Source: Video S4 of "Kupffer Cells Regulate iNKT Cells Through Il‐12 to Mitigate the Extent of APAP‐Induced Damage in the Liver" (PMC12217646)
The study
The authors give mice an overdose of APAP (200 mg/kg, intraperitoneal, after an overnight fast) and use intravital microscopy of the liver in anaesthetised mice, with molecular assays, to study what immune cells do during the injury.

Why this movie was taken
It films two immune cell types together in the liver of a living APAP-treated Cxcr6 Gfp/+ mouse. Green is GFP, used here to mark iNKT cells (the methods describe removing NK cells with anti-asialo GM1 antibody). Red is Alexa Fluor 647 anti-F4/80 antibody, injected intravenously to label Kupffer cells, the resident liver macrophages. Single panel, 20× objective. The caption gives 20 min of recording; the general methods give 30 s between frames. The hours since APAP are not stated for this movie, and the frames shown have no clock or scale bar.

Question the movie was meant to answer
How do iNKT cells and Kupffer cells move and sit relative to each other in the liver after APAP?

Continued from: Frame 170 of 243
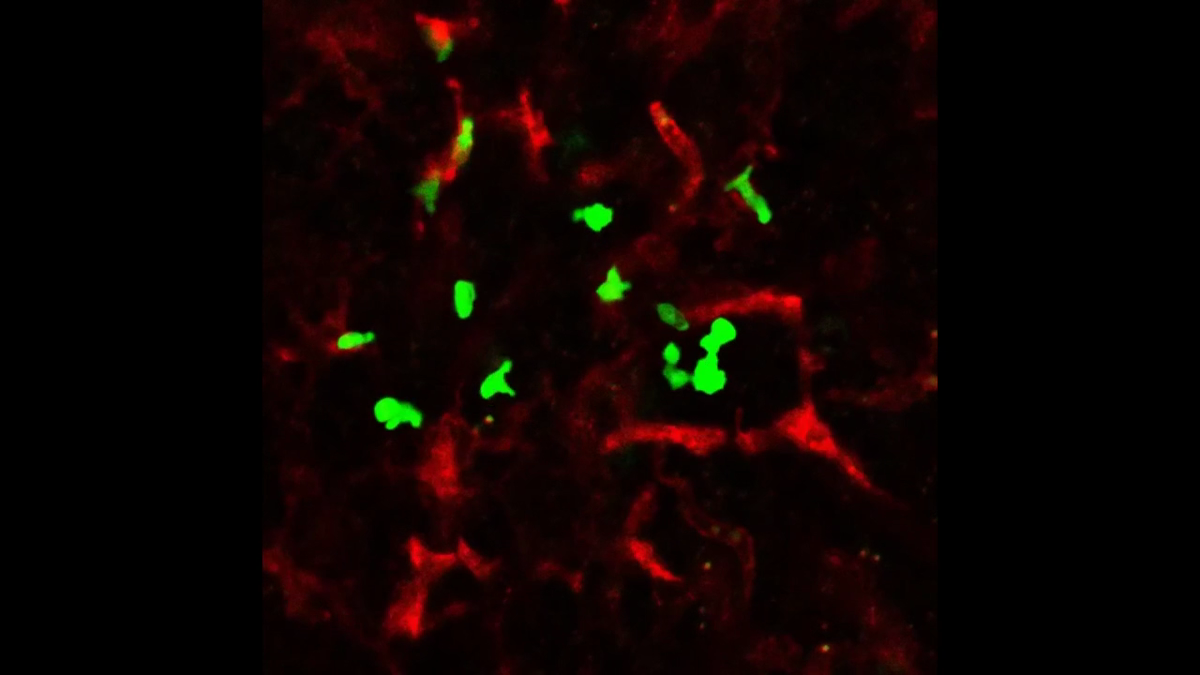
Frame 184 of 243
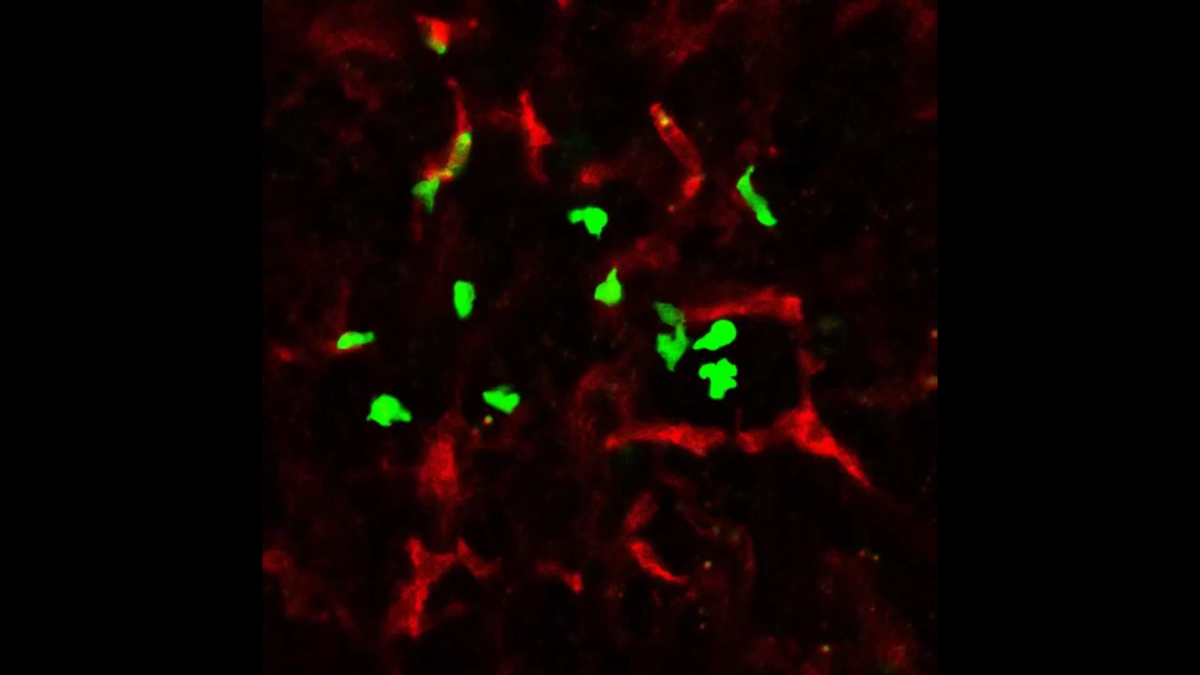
The iNKT cells keep breaking and remaking their contacts. In the loose group, the remade bridge lasts most of the interval while the lower bright cell spreads, then breaks. The upper cell keeps a short tail and the lower one contracts into a lobed body. Their dim neighbour gathers its bulb and body together, brightens, and reaches up to touch the upper dim cell, leaving the bright pair.

Above the ragged central Kupffer cell, a two-pronged iNKT cell draws its prongs in, compacts, and creeps less than half a body length before putting out new lobes. Retraction before movement suggests a change of polarity.

Along the curved macrophage, the upper iNKT cell spreads down most of its length. The cell at the lower tip tapers outward, then pulls back against the macrophage, and the two cells' GFP runs together late in the interval. At this resolution that is contact or overlap, and shared footing is as plausible as attraction. Kupffer bodies stay put.

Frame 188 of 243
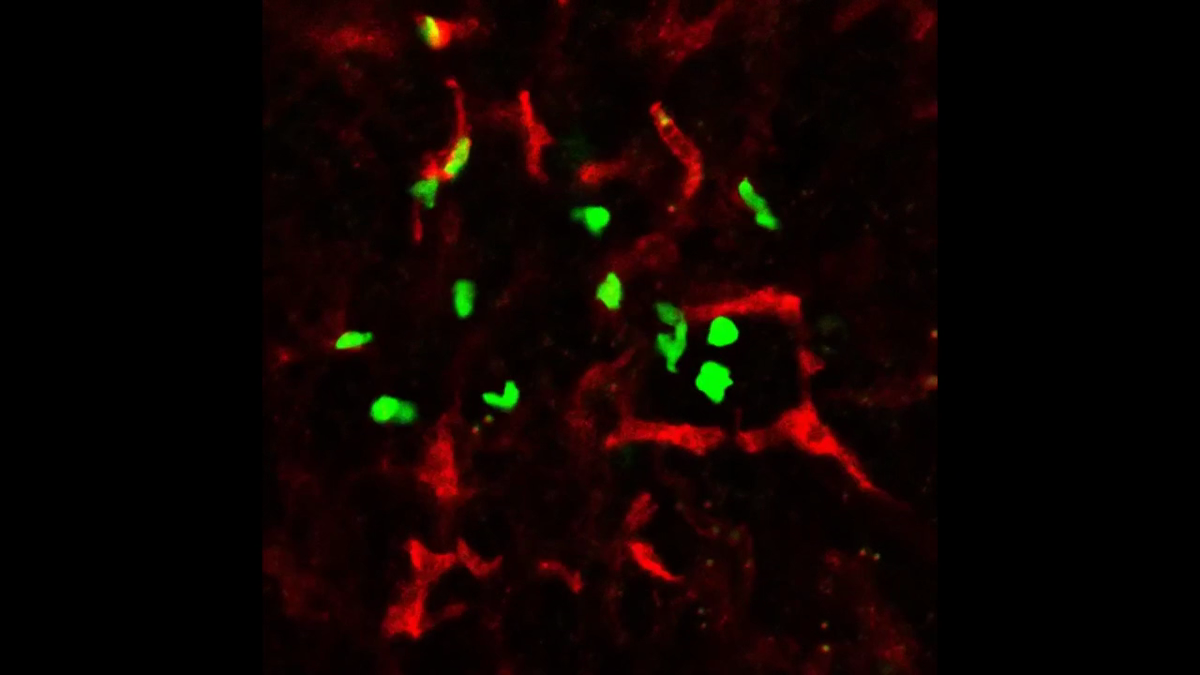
The iNKT cells are mostly in a retraction phase, pulling in protrusions while their bodies stay near the same spots. In the loose group, the upper bright cell loses its tail and rounds up, and the lower one fills in its lobes to become a blunt polygon. A clear gap remains, so their latest separation holds. Their dim neighbour narrows to a downward point but keeps touching the upper dim cell. Such rounding probably reflects cortical actomyosin contraction. The changes appear as one step, so their order within it is unknown.

Other iNKT cells keep reshaping: one left of the group folds into a V, while another, below the faint rounded Kupffer cell, withdraws its upper spike.

On the curved macrophage, the upper iNKT cell shortens into a brighter, compact body and so separates from the lower one, which stays at the tip; their meeting was brief. The uppermost iNKT cell shifts back up along its macrophage's flank, regaining overlap. Kupffer bodies hold position; their sharper branches and some dimmer iNKT cells suggest a focal shift.

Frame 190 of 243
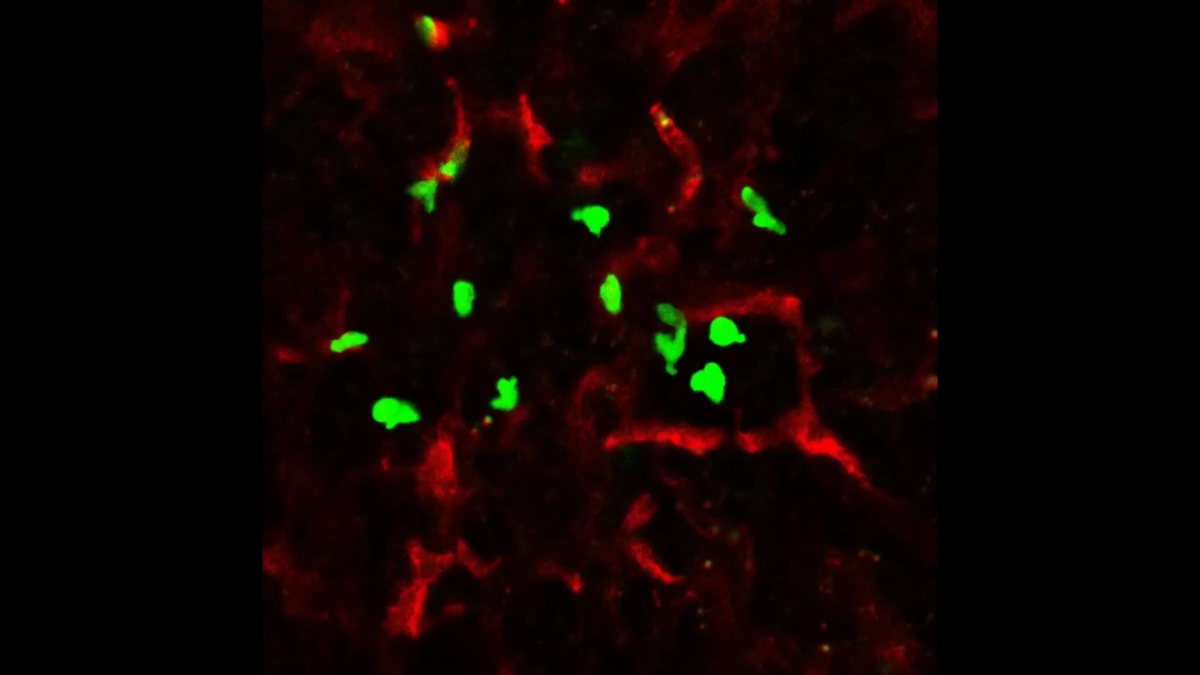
The iNKT cells have gone back to pushing out protrusions, so the rounding in the last note was a brief pause and not a settled state. In the loose group, the upper bright cell buds a small knob from its side, pointing away from its dim neighbour. The lower one swaps its blunt polygon for two broad lobes, one toward the upper cell and one toward the dim neighbour. Neither lobe bridges the gap, so the bright pair stays apart. New actin-driven protrusions probably explain these shapes. They point in different directions, which looks more like local probing than a shared response to one cue.

Left of the group, the V-shaped cell draws in its long arm and becomes compact and knobbly without leaving. On the curved macrophage, the upper iNKT cell's bright bulk shifts toward the cell at the lower tip while its rear dims, consistent with creeping along, though tilting out of focus could contribute. Kupffer bodies hold position; their dimmer branches probably reflect another focal shift.

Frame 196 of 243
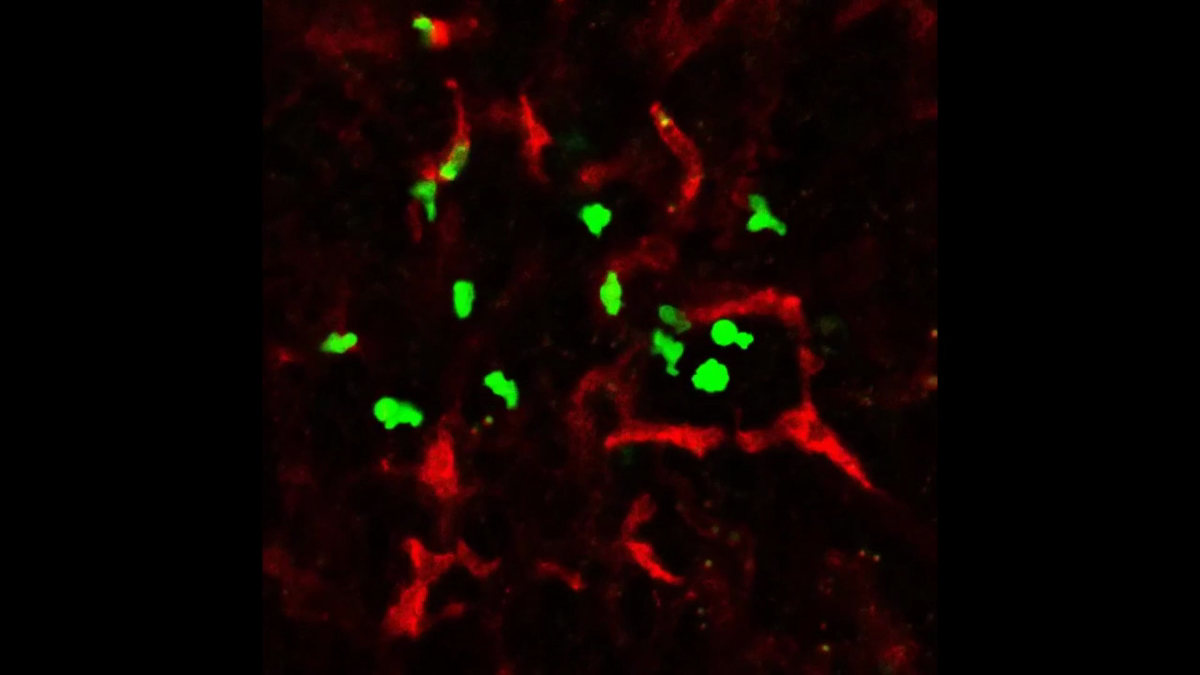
The iNKT cells are again separating and redirecting protrusions more than travelling. In the loose group, the upper bright cell's knob lengthens into a bulb on a narrow neck, while the lower cell draws in its two lobes and becomes round with a scalloped edge. The bright pair stays apart: the lobe aimed at the upper cell led to no contact, which fits brief probing. Their dim neighbour first develops a narrow gap from the upper dim cell, then shifts slightly away, so that touch also looks transient.

Left of the group, the knobbly cell swings its leading lobe to the opposite side with little displacement, probably a change in where actin pushes. Above and to the right of the group, an elongated iNKT cell abruptly shortens and forks. The iNKT cell on the left-hand, branched Kupffer cell creeps about a fifth of its length toward that macrophage's body. It made a similar inward trip early in the recording and then went back out, so it appears to shuttle along one macrophage.

On the curved macrophage, both iNKT cells remain, the lower one tapering. The uppermost cell loses some overlap with its partner again. Kupffer bodies hold position, so the iNKT cells still account for the changing pairings.

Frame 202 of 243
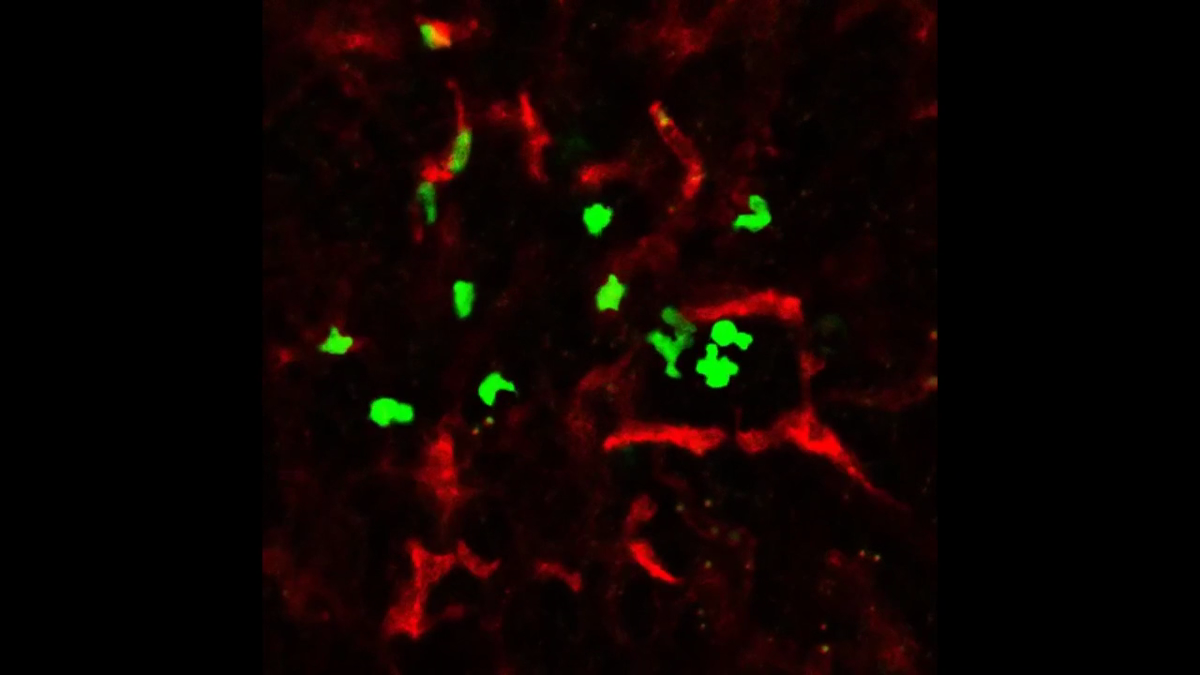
The iNKT cells are reaching back toward neighbours they had left. In the loose group, the lower bright cell first raises a small peak, then extends it into a finger toward the upper cell, and ends as a clover of several lobes. The finger comes up to the upper cell's edge with little or no gap, so touch is possible but not resolved. Lobes also grow in other directions, so probably several sites of actin assembly are active and contact may be incidental. Their dim neighbour again meets the upper dim cell, another remade association.

Left of the group, one iNKT cell bends into a hook in place, while the cell between it and the group shortens into a polygon.

On the curved macrophage, the upper iNKT cell's bright bulk moves back up and the lower cell narrows and dims, so their earlier approach has reversed. This weakens steady mutual attraction. The uppermost iNKT cell regains overlap with its Kupffer cell, whose body, like the others, stays put.

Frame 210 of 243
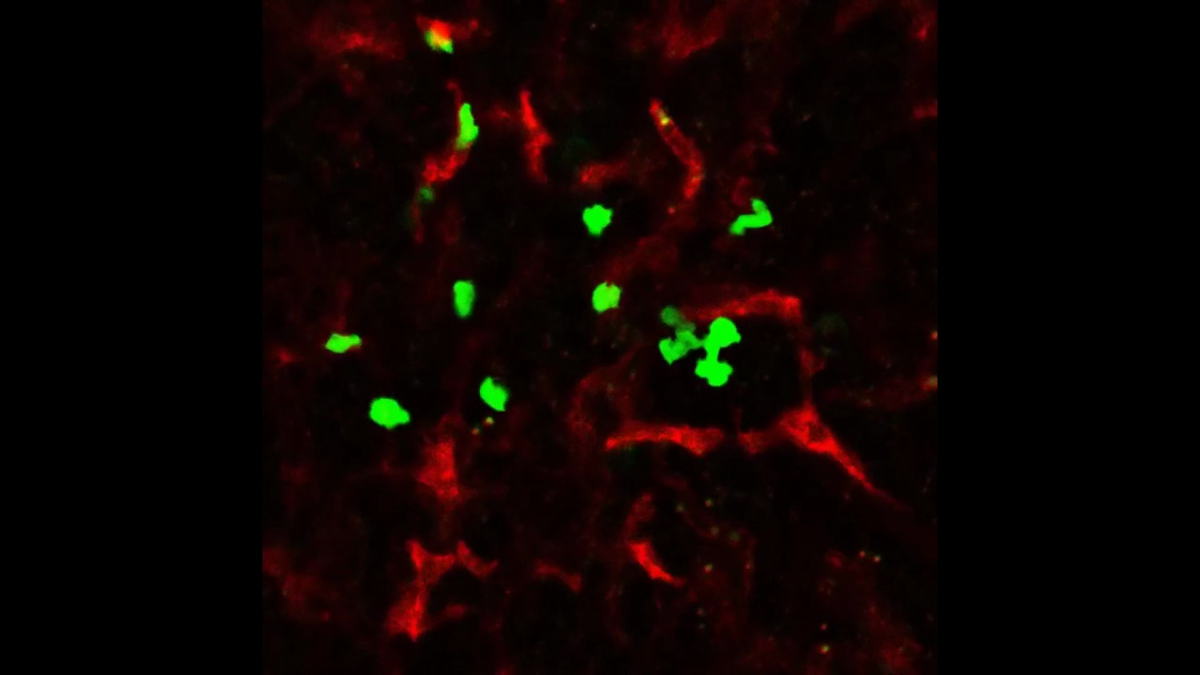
The iNKT cells in the loose group have drawn together again. The finger raised by the lower bright cell now joins the upper cell as a thick bridge that lasts to the end of the interval, so the possible touch in the last note did become contact or overlap. The dim neighbour then appears in the same step with an arm reaching that bridge, while still meeting the upper dim cell, so all four cells form a chain. The upper bright cell also draws in its side bulb. Repeated probing between close neighbours probably explains this; no labelled Kupffer cell lies between the bright pair to hold them together.

On the curved macrophage, the upper iNKT cell brightens and crawls about half a body length further up, while the lower one shrinks to a faint spot, leaving focus or the site. Their separation further weakens mutual attraction. Left of the group, the hooked cell rounds up in place. The uppermost cell slips to its macrophage's lower edge, and Kupffer bodies stay put.

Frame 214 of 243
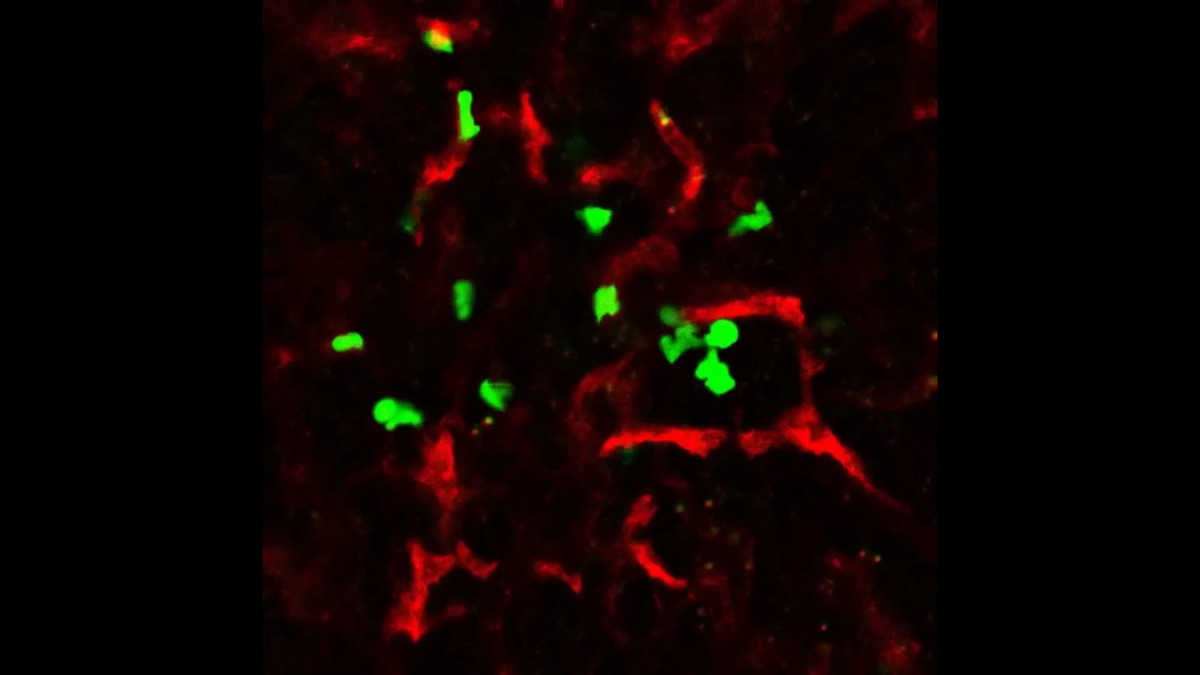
The iNKT cells are swinging back toward separation: in the loose group, the bright pair's thick bridge persists at first, then narrows to a pinched point. The upper cell rounds into a near-sphere, while a tapered stalk remains on the lower one. The bridge therefore looks mostly like the lower cell's own protrusion, consistent with the finger it raised earlier, and cortical contraction in the upper cell probably helps thin the link. The dim neighbour's arm still reaches the upper cell, so the chain is weakened but not clearly broken.

Farther left, a rounded iNKT cell keeps its body in place and spreads a dimmer lobe toward the flank of a nearby Kupffer cell, without reaching it. This is probably a probe.

On the curved macrophage, the upper iNKT cell stretches into a rod and creeps farther up, as the faint lower one recedes past the opposite end. Kupffer bodies stay put; their sharper outlines, alongside several dimmer iNKT cells, suggest a focal shift.

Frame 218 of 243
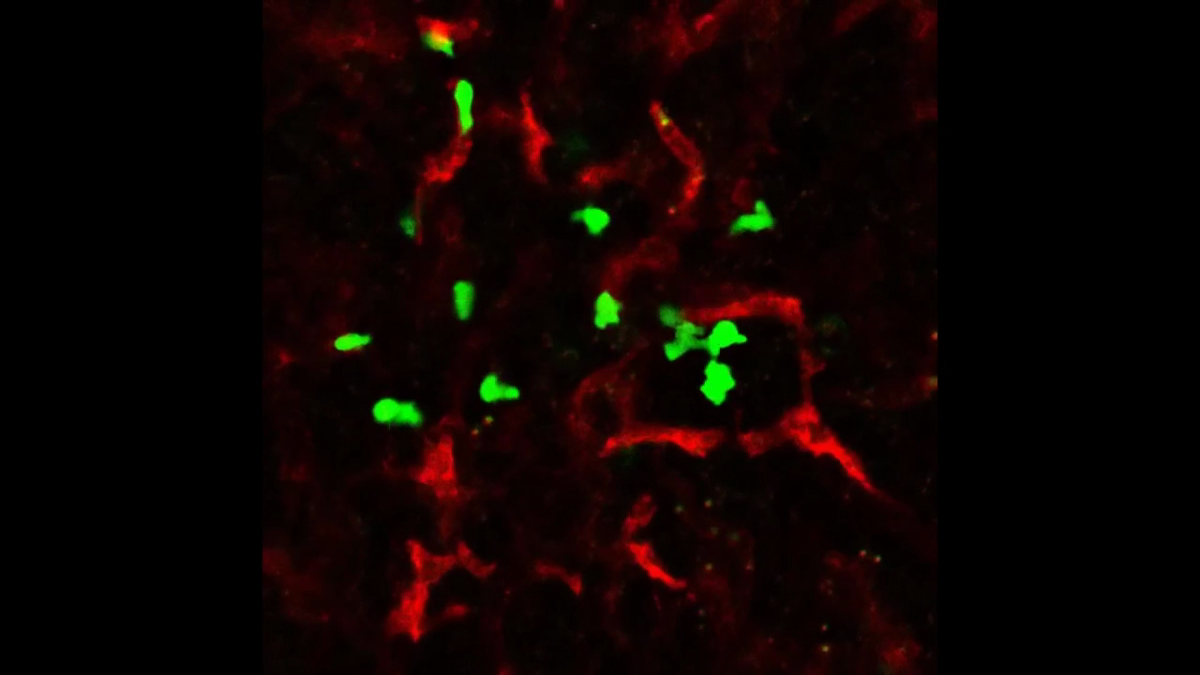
The iNKT cells are trading roles at their contacts. In the loose group, the lower bright cell first withdraws the tapered stalk it had raised, leaving a hairline gap or pinched point. This supports the stalk as its own protrusion. The upper cell then stops being a sphere, pushing a lobe outward and a short tail down toward its partner. The pair still nearly touch, but now mainly through the upper cell's reach, probably as its cortex relaxes and actin pushes at two sites. The dim neighbour's arm still meets the upper cell.

Left of the group, the cell that was hooked earlier draws in its dim, broad side, then extends a blunt knob toward the group while its body stays put; one probe does not show attraction.

On the curved macrophage, the upper iNKT cell pulls in its rear foot and creeps farther up with a broadened front, a crawling step. The faint lower cell brightens slightly, now about a body length beyond where it had sat at the opposite tip. It probably crawled off that end as well as dipping out of focus, so the two cells have moved apart in opposite directions. Kupffer bodies hold position.

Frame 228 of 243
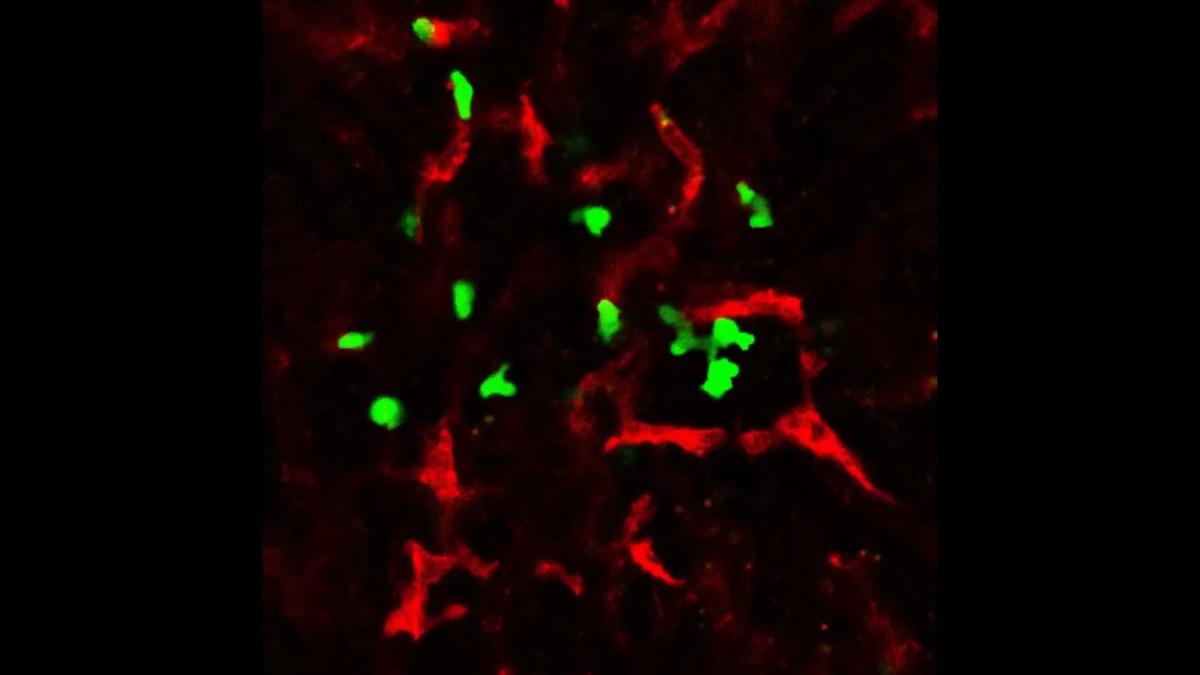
The iNKT cells are abandoning several probes and restarting protrusion elsewhere. The rounded cell farther left pulls its lobe back from the Kupffer cell flank and becomes a sphere, quickly and without having made visible contact, which supports the earlier reading of a probe. It has extended and withdrawn a lobe on this same side several times, so its probing looks repetitive. Left of the loose group, another cell first withdraws its knob into an oval, then raises a spike in a new direction from nearly the same place. The forked cell above the group likewise retracts its side arm and extends away from the group. Cortical contraction followed by actin assembly at a new site probably explains these switches.

The cell below the faint rounded Kupffer cell travels instead, reaching about half a body length from where it usually sits.

In the group, the bright pair stays linked by a thin strand as the lower cell raises a lobe toward it, so both partners now reach.

On the curved macrophage, the upper iNKT cell creeps mostly past its end, while the faint lower cell remains just beyond the opposite tip. The uppermost iNKT cell slides round from its macrophage's lower edge to its side. Kupffer bodies hold position.

